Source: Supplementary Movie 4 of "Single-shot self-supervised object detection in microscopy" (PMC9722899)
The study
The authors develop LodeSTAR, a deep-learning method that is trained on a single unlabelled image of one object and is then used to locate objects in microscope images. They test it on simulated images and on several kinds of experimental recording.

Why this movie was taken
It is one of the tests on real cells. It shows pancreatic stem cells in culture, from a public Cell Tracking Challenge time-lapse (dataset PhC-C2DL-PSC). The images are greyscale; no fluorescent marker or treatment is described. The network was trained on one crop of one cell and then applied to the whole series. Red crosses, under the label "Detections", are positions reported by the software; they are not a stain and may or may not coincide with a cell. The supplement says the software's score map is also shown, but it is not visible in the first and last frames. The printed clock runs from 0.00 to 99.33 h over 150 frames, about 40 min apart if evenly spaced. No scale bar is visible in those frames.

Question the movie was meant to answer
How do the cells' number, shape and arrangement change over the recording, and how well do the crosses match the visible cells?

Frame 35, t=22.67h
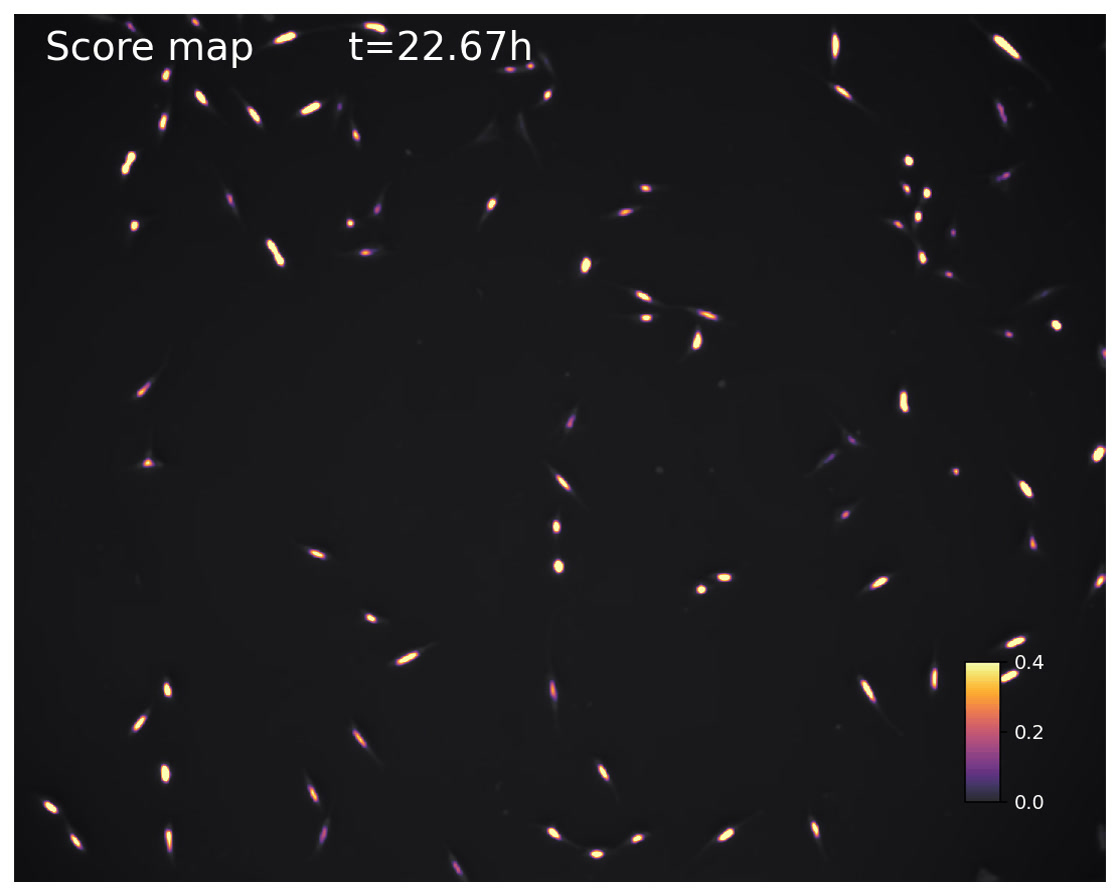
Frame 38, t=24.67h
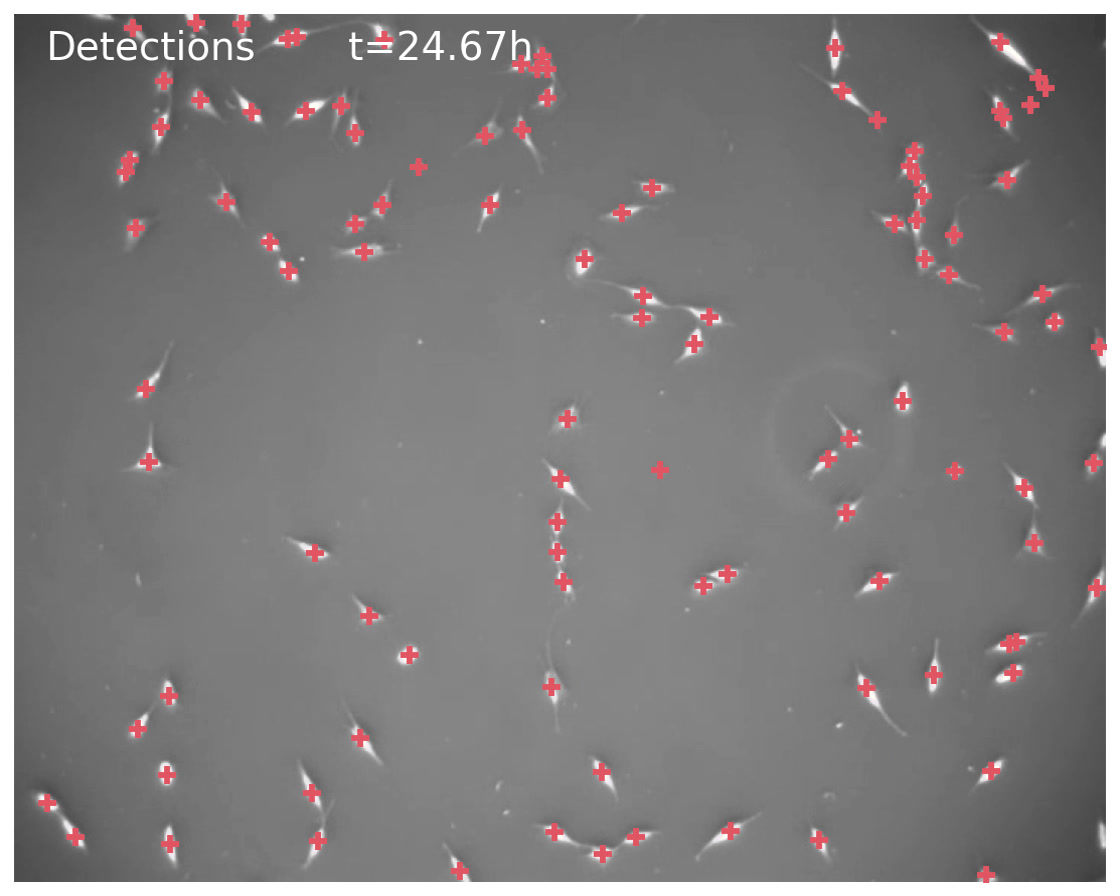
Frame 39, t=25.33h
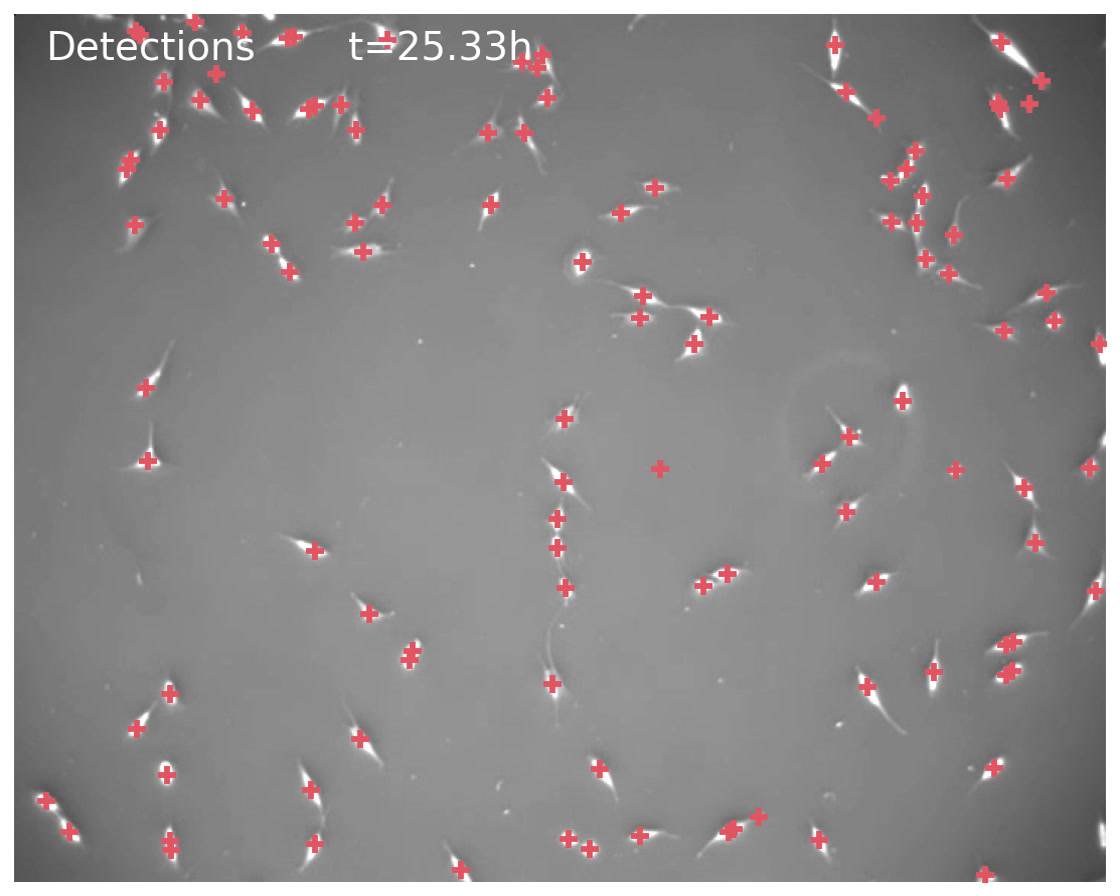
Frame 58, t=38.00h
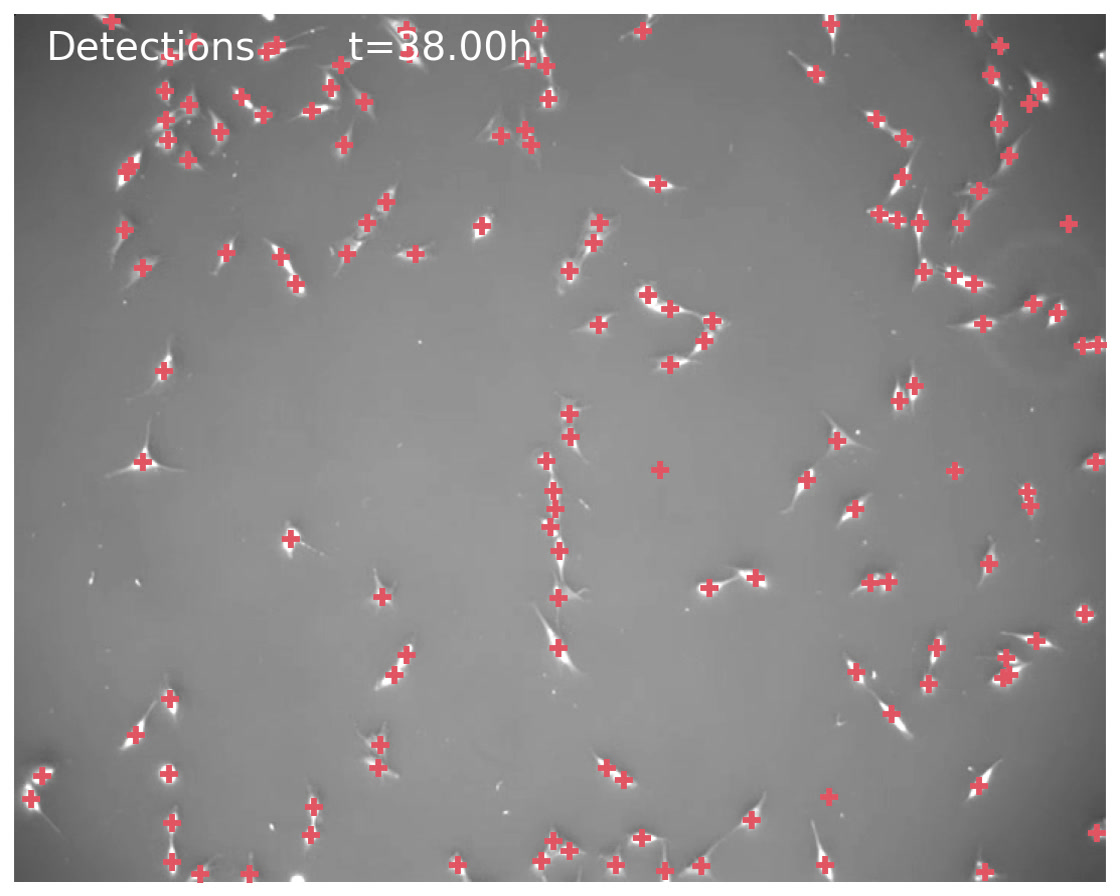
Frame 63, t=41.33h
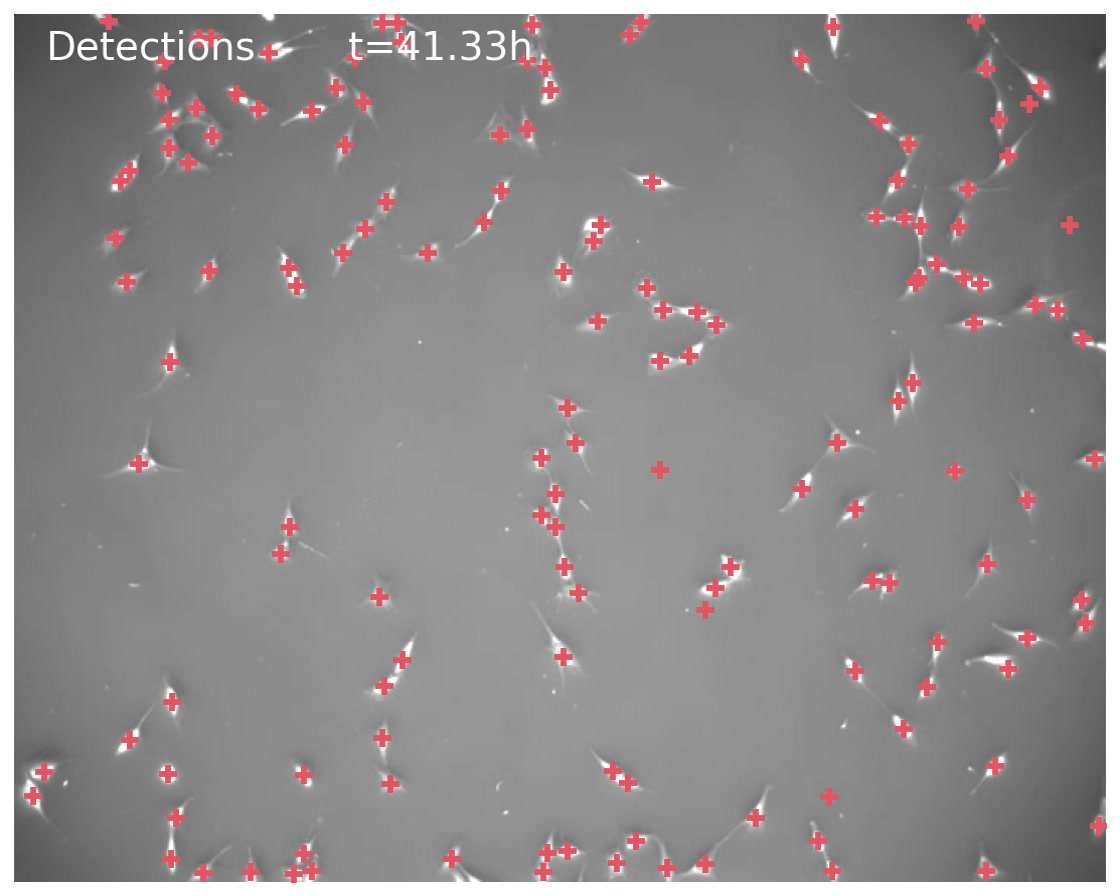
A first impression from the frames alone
One division leaves two sisters locked end to end without visible division for about 76 h. Seen: a mother contracts and gives two bodies near 23.33 h. They stay in line at nearly the same place and become one long, often waistless band after 78 h, with no visible further division, while the network grows around them. Established: cytokinetic failure, senescence and fusion can all yield large non-dividing bodies. Inference: incomplete abscission followed by re-merging into one binucleate body would explain joint location, shared arrest and loss of the waist together.

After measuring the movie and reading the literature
Two sister cells stay joined, undivided, while neighbours multiply
In one of one followed pair, two daughters of a pancreatic stem cell stayed end to end, bright and with no visible further division while detections in the field rose about five-fold; the narrowing between them came and went, so the movie does not show that they merged back into one cell.

The test that would decide this cannot be run here: there is no nuclear, membrane, midbody or senescence label, and from frame 138 the body is clipped to white, hiding any boundary. What follows is one pair in one movie.

A bright spindle-shaped cell at the left end of the upper chain divides early. It becomes compact in frames 33-34 and is two bodies by frame 36. Detections then rise from 107 at frame 39 to 558 at frame 150, a little over two doublings. The two daughters do not visibly divide. They stay in line in nearly the same place, the joint centre moving within about 11 by 18 pixels, and stay bright while most cells dim. That part of the first reader's observation holds.

The loss of the waist does not hold as stated. The waist is 0-2 px wide just after division, 8-10 px at frames 44-50, 4 px at 55-56 and 11-13 px at 89-113. The score map shows two lobes at 68-81, a neck at 117-118, one band from about 120 to 133 and a neck again at 134-135. A returning neck argues against a completed merger. It does not exclude one: the waist at 89-113 is as wide as a cell body, and grey frames 64-65 look joined just before the score map shows two lobes. The late band is weak evidence too, since the undivided mother gave one (frames 19-32).

The pause is also not unique. Of five other bodies followed in sparse left crops, two stay single for over 100 frames. One of them rounds near 143-145, with extra bodies by 147; the other, bright and nearly still, is single to the end. These were chosen for visibility, so they show that such pauses occur, not how often.

The best reading is two separate sisters in contact, slow or out of cycle (about 75%, inferred). An open bridge (about 10%) and re-merging into a binucleate cell (about 8%) remain untested.

The source paper reports only detection; Fig. 3h shows the body without comment. The nearest work tracks rat pancreatic stem cells and finds a broad range of life times, with siblings dividing at similar times. What is left as new is a single example. That paper's doubling of roughly 20 h, against 34.5 printed h here, suggests a clock twofold slow, making 76 h nearer 38 h; this is inferred. In prostate cancer cells and fibroblasts, daughters can also decide differently, so shared arrest is not a rule.

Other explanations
1. Open bridge from incomplete abscission, without full merging: about 10%. For: joined in line, wide waist at 89-113. Against: nearly separate at 37-39. Untested: no membrane or midbody label.
2. Re-merging into one binucleate body (first reader): about 8%. For: uniform band about 120-133, wide waist. Against: neck returns at 134-135; the single mother also gave a uniform band (19-32), so the band reflects software scoring of a long bright shape; a connected pair of lobes occurs elsewhere at frame 124.
3. Dead or dying remnants: about 4%. Against: the tip process extends and retracts, and the body contracts and recovers at 61-65.
4. Missed division or identity swap with the neighbour at 91-97: about 3%. Against: position is continuous in every frame.
5. Senescence could accompany any of these; untested. The narrow bright form is not the flat form usually described (established knowledge).
Display clipping and the score map explain part of the apparent late loss of waist, not the pair itself.

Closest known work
Nearest: PMC3210784 (opened). Rat adult pancreatic stem cells, 4x phase contrast, 1.6 um pixels, 10 or 15 min frames; very likely the same cell type, perhaps the same series (inference, not matched). Reports doubling of roughly 20 h, mean life times about 12-20 h, a long tail and similar sibling life times. Differs: complete mitosis-to-mitosis paths only, and no joined undivided pair in the passages read. Left as new: one example of such a pair.
PMC7594744 (opened): mouse ES sisters stay bridged long after division with correlated timing; labelled, and cells go on dividing.
PMC13047055 (opened): daughter re-coalescence into binucleate cells; engineered chromosomes.
PMC5412395 (opened): furrow regression under v-Src, a review.
PMC8703172 (opened): spontaneous quiescence after mitosis; daughters can decide differently, which runs against assuming that sisters arrest together.
PMC10333123 (opened): benchmark review; high mitotic activity in this dataset.
PMC13106940 (opened): tracker with cell fusion; other data.

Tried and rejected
- Automatic linking for a base rate: 24 of 97 starts reached frame 150, but identities are unreliable, so no base rate is claimed. Replaced by the small visual control in a check (5 bodies, not random).
- Earlier statement that one left cell was single from frame 1 to 63 rested on five sampled frames; now checked every second frame.
- Waist gaps at 92-97: contaminated by a neighbour.
- Score-map gap as a cell boundary: rejected (grey frames 64-65).
- Area as a fusion test: uninformative, crosses are in the mask.
- Internal boundary from dimmed crossfade frames: inconclusive, score colour is mixed in.
- 2017 benchmark paper for the frame interval: not in the open collection.

